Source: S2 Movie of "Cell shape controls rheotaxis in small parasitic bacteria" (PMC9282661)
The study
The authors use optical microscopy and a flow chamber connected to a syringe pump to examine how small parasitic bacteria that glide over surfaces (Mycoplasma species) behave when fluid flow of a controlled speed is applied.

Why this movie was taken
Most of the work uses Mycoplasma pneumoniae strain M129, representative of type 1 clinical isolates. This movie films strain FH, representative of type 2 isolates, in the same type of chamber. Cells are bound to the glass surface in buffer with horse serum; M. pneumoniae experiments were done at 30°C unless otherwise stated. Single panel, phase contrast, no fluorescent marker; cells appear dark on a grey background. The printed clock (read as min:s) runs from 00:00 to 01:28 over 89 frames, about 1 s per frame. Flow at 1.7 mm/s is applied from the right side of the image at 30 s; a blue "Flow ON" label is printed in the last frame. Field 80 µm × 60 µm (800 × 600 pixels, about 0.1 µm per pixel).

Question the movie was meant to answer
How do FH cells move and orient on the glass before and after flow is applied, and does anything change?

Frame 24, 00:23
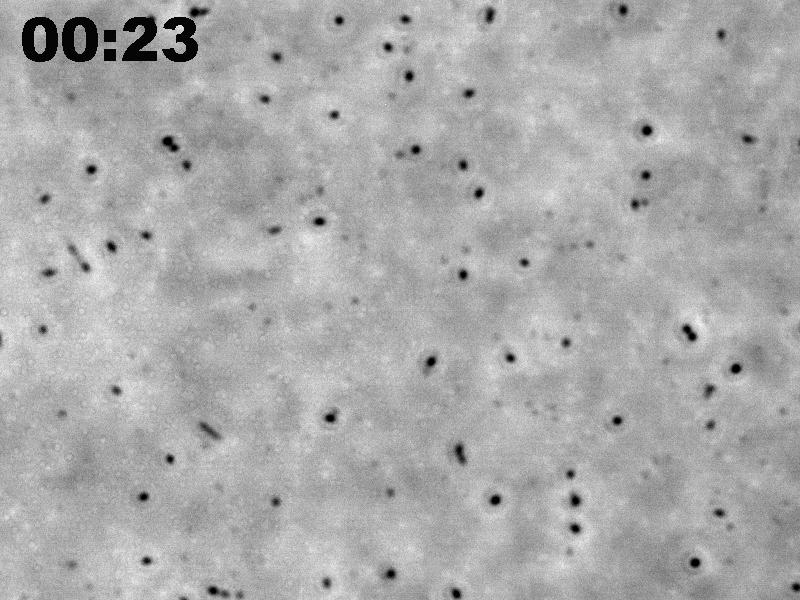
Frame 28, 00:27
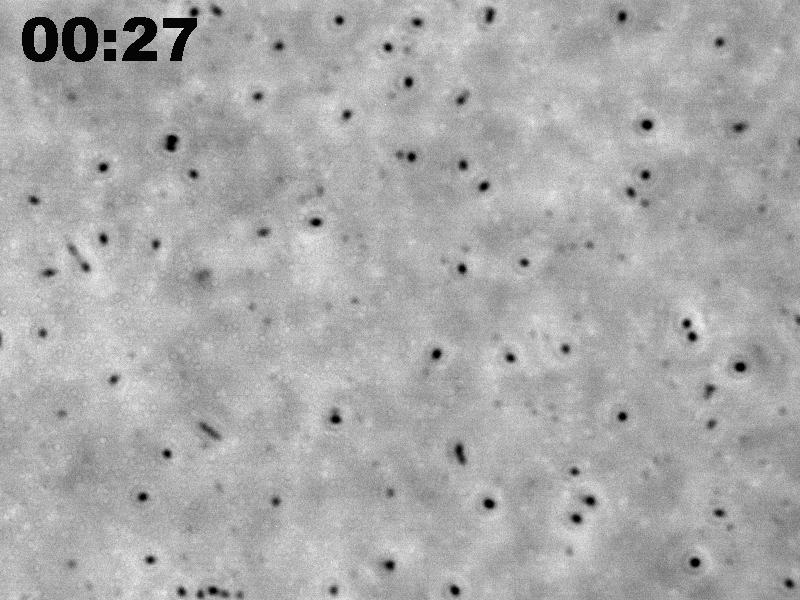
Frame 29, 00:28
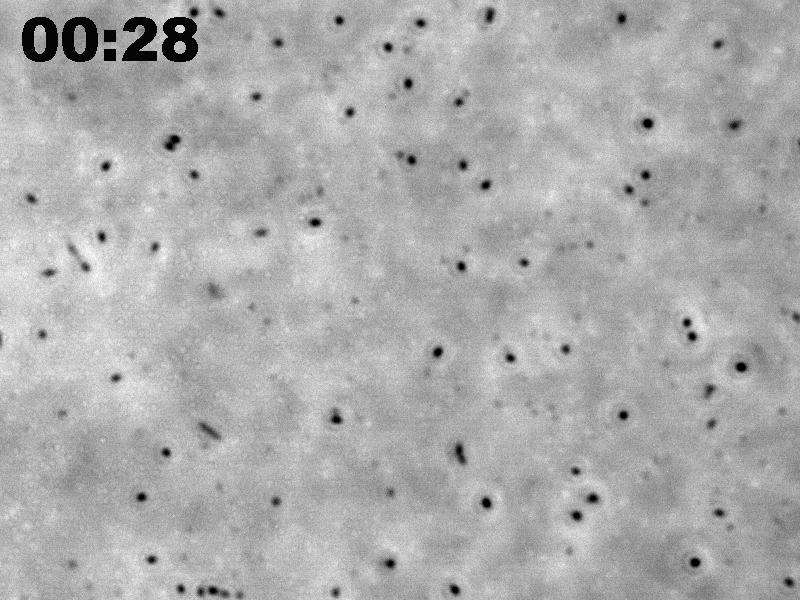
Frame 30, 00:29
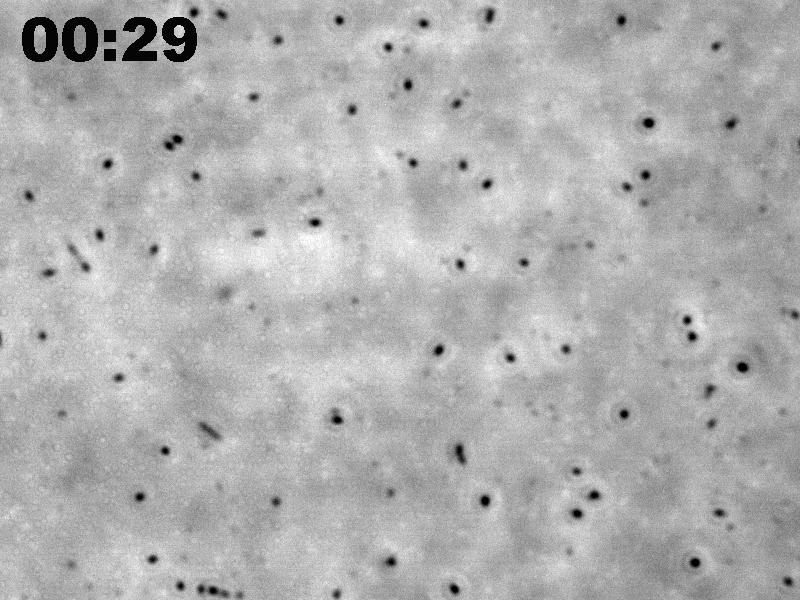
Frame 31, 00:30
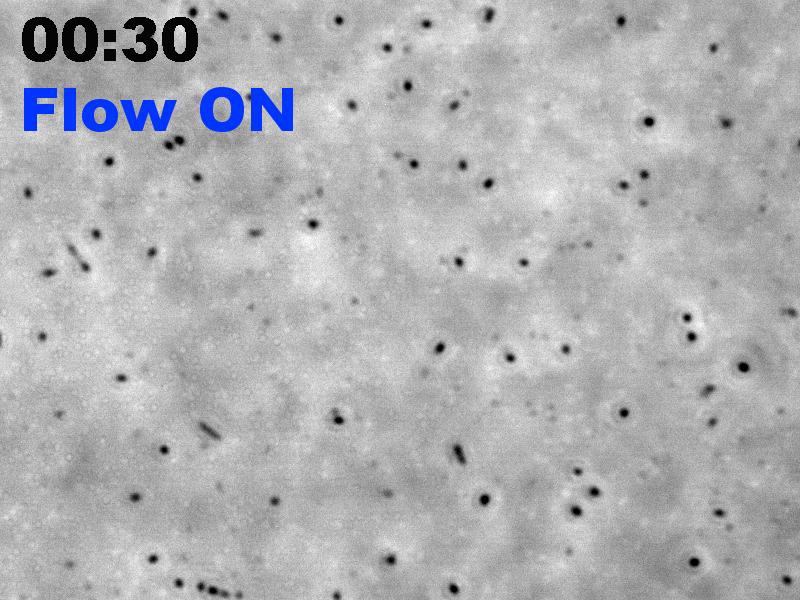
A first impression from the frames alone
Gliding slows by about half under flow, even in a cell that did not need to turn. Seen: tracked gliders go from about 0.2 to 0.1 µm/s, and the cell already heading upstream on a nearly straight path also drops to roughly half its pace, so turning is not the cause. The slower pace lasts nearly a minute. Established: other work cited in the notes puts FH stall near 20 pN. Inference: drag on a sub-micrometre body next to the wall may be far below stall, in which case simple loading would not halve the speed. Alternatives: slower adhesin release under backward load even at low force, cooling by syringe buffer below 30 °C, or a change in free sialylated ligand or other solutes as the buffer is exchanged. The size and persistence of the slowdown are not explained by the background.

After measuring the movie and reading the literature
Flow slows gliding bacteria, as the paper plots
When liquid starts flowing over them, these gliding bacteria (29 of 29 FH cells that went on moving upstream) drop within a few seconds to about 40% of their earlier speed, most likely because the current pushes back on them; the paper already plots this fall in speed with rising flow.

Three things limit the causal claim. Glass temperature, a matched warm buffer and a flow-stop in FH cannot be tested here. Isolated attachment organelles, which lack the drag-catching body, also look slower at 1.7 mm/s in Fig 4D. And downstream-heading cells show no clear speed-up at onset, although that test is ambiguous.

The observation itself is sound. After removing stage drift, 30 of 30 motile FH cells slowed, from a median of 0.219 to 0.088 um/s, while immobile objects stayed under 0.01. Splitting the no-flow period in two gives a ratio of 1.03, so cells were not already slowing. The fall starts at flow onset, not frame 24, takes about two to three seconds, and lasts to the end with a small further decline.

Turning is not the cause. Comparing only upstream moments, 11 of 11 cells slow. Of five already going straight upstream, four fall to 0.51-0.70 and one, the slowest, does not change.

Other movies agree. At 1.0 mm/s, 112 of 124 M129 cells slow, to 0.755; with 0.25% methylcellulose at the same flow, 80 of 80 slow, to 0.18; M. mobile at 1.7 mm/s, 18 of 18, to 0.69. The M. penetrans movie was unusable. The viscosity comparison is the best evidence for drag, although methylcellulose may also alter adhesion. In Fig 1C one cell's steps widen again soon after flow stops. That speaks against buffer exchange, because the new buffer is still there. Cooling is weakened by the heated room and by M. mobile slowing without heating.

Is drag large enough? Scaling the paper's rod-drag estimate gives about 8 pN at 1.7 mm/s, against a measured FH stall of 19.7 pN. This is inference: it assumes 3.2 mm/s for the published 150 pN and ignores the wall. It still removes the puzzle that drag should be negligible. FH and M. mobile slow more than a straight line predicts (24 of 29 and 15 of 17 cells below it), M129 does not (52 of 103). A convex load-speed curve or load-sensitive release would fit; neither was tested.

The paper already plots this. Fig 2D shows FH near 0.10 um/s at about 1.7 mm/s, against 0.086 here, and the text cites this movie. It calls the trend a positive correlation because upstream velocity is negative. Only the paired single-cell numbers are additional. The finding is real and ordinary.

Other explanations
1) Cooling by syringe buffer, about 6%. For: gliding halves from 37 to 30 C; Fig 4D organelles also look slower at 1.7 mm/s; no temperature record; the small continued decline. Against: the room was heated for M. pneumoniae, and unheated M. mobile still slows, 18 of 18; viscosity at equal flow speed changes the effect about fourfold; fast onset and the Fig 1C recovery of one cell.
2) Buffer exchange (free sialylated ligand or other solute), about 3%. For: free ligand slows gliding; syringe buffer composition not stated; would slow organelles too. Against: chambers pre-washed with serum buffer; graded with flow speed (Fig 2D); in Fig 1C speed returns when flow stops although the new buffer remains (n=1).
3) Load acting on adhesin release or catch bonds in place of shortened steps: perhaps 20-30% as a sub-mechanism inside the best explanation. For: FH 0.40 (CI 0.26-0.475) against 0.56 linear, 24 of 29 cells below it; M. mobile 0.69 (CI 0.61-0.75) against 0.80, 15 of 17 below; the authors mention catch bonds. A convex force-speed curve fits equally well, and M129 shows no excess (52 of 103 below). Untested.
4) Tracking, focus, drift or turning, <2%: placebo ratio 1.03, immobile objects steady, heading-matched 11 of 11. Curved paths hide slowing, not create it.
5) Methylcellulose altering adhesion in S3: possible part (pre-flow speed already 0.207 against 0.321), but the within-movie fall remains.
The rest (about 10%) is mixtures or unknown.

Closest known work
PMC9282661 (source, opened): nearest; same effect, strain and flow speed as a population plot. Left as new: only the paired before/after numbers. PMC8498583 (Mizutani and Miyata 2021, opened in passages): stall force 19.7 pN FH, 23.7 pN M129, load-dependent step size, slowing by free ligand; same load dependence by optical tweezers, not by flow. PMC4937208 (M. mobile directed detachment; search opening only, not opened): a lead on release under load. PMC12393216 (Thermus upstream migration by pili; search opening only, not opened): different organism and motor.

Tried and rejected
Turning as the cause: rejected, 11 of 11 heading-matched and 4 of 5 straight upstream cells slow. Slowing from frame 24: rejected by time course and placebo split. Drift and defocus: corrected or excluded. Downstream-heading cells speeding up at onset: no clear speed-up at 1-s lag (FH n=4, M129 n=31), which fails to support load, but flow pushes the cell body so the test is ambiguous. Size effect: significant in M129 only. S8 paired measure: unusable. Flow-stop recovery: not filmed in the opened movies; only one cell in Fig 1C.

